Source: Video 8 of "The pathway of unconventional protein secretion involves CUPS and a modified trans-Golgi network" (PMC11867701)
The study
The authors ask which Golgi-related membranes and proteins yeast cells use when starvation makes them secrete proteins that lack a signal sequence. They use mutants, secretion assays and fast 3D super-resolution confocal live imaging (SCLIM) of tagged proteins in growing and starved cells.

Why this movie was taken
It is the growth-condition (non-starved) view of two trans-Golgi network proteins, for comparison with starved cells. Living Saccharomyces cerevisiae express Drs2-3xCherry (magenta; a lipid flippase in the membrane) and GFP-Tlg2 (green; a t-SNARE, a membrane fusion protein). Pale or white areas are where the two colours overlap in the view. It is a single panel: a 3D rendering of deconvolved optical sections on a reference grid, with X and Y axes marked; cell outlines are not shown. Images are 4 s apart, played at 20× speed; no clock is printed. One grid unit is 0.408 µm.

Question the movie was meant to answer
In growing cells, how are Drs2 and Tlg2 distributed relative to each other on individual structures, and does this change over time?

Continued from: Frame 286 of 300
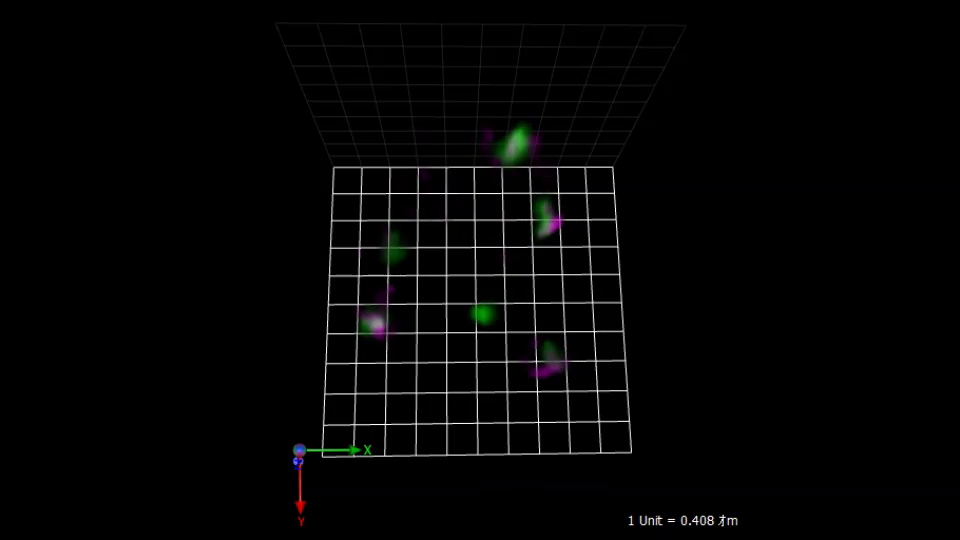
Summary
In these growing cells, the trans-Golgi is a scattered, changing set of membranes in which Tlg2, for vesicle fusion, and Drs2, for lipid flipping and carrier formation, usually occupy adjoining, partly overlapping zones. The 300 frames hold only 20 acquired images, each shown for 15 frames. At the stated 4 s interval they span 76 s; 20× playback at an ordinary 30 frames/s would instead imply 10 s per image and 190 s, so times are given at 4 s with that caution. The central body began Tlg2-rich with a small Drs2 patch, gained overlap by frame 46 (~12 s), returned to Tlg2 at 76 (~20 s), became Drs2-rich by 136 (~36 s), and was a string of Drs2 pieces at 166 (~44 s) that had dispersed by 211 (~56 s). This probably reflects late-cisterna breakup. The end body, nearest one edge of the imaged volume, was almost purely Drs2 at 46, mixed at 91 (~24 s), Tlg2-rich for a single image at 166, Drs2-rich in the next, and Tlg2 with a mixed core at the end. The lower body grew as a Tlg2-rich membrane, then dimmed and kept Drs2 along one edge by 286 (~76 s). New Tlg2 bodies appeared as others vanished, but summed Tlg2 and Drs2 fell by roughly two-thirds or more between the first and last five images, so membrane turnover is mixed with probable bleaching or signal loss.

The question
The movie answers this partly. Drs2 and Tlg2 often share a structure but are rarely fully mixed: one forms a patch, cap or flank beside the other, with an overlap zone between (frames 1, 46, 91, 286). On average about a third of the Tlg2 area and half of the Drs2 area overlap in this view. Some bodies carry almost only one protein (Drs2 at 46; Tlg2 at 286). The arrangement changes from one image to the next. The central body from 106 to 166 fits Tlg2 preceding Drs2, the order expected because Tlg2 peaks before Sec7 [PMC6703704] and Drs2 largely colocalises with Sec7 [PMC7615381]. The end body instead swings back and forth, so a strict order is not shown. A Tlg2 sub-compartment mostly separate from Sec7 membrane has been reported in other work [PMC10361720] and would also give adjoining zones. With coarse intervals, no cell outlines and overlap along the viewing direction, zones within one cisterna cannot be cleanly separated from touching compartments. The paper's two starved movies of the same pair show more overlap, roughly 55-70% of either protein's area, but viewing angle, scale and display settings differ, so this suggests a difference and does not establish one.

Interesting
1. Tlg2 returned at a site that had been Drs2-rich (end body, frames 46 to 76 and 151 to 166). Young cisternae may arrive at, dock to or fuse with old ones at a preferred place, or attached Tlg2 and Drs2 compartments may turn and trade places. I have low to moderate confidence, because identity was not continuous and Drs2 fell in the other large body too at 166. Faster imaging with an early Golgi marker and Sec7 would test it.

2. The Drs2 zone repeatedly moved to another flank while the Tlg2 body persisted (lower body; side body, 256 to 286). The change is clear, but the cause could be rotation, redocking or re-sorting. A third marker fixed to one zone, or photoconversion of one patch, could separate these; correlative electron microscopy would show whether the membrane is continuous.

3. The lower body enlarged to roughly 0.7 µm and looked curved at 166, with Tlg2 strong and Drs2 limited, then lost about half its Tlg2 in the next image as it stretched. It may have grown by fusion of returning vesicles or other cisternae and then tubulated. Confidence is low, since reorientation could also broaden it. Volume tracking, and acute loss of Tlg2 or its partner SNAREs, would test this.

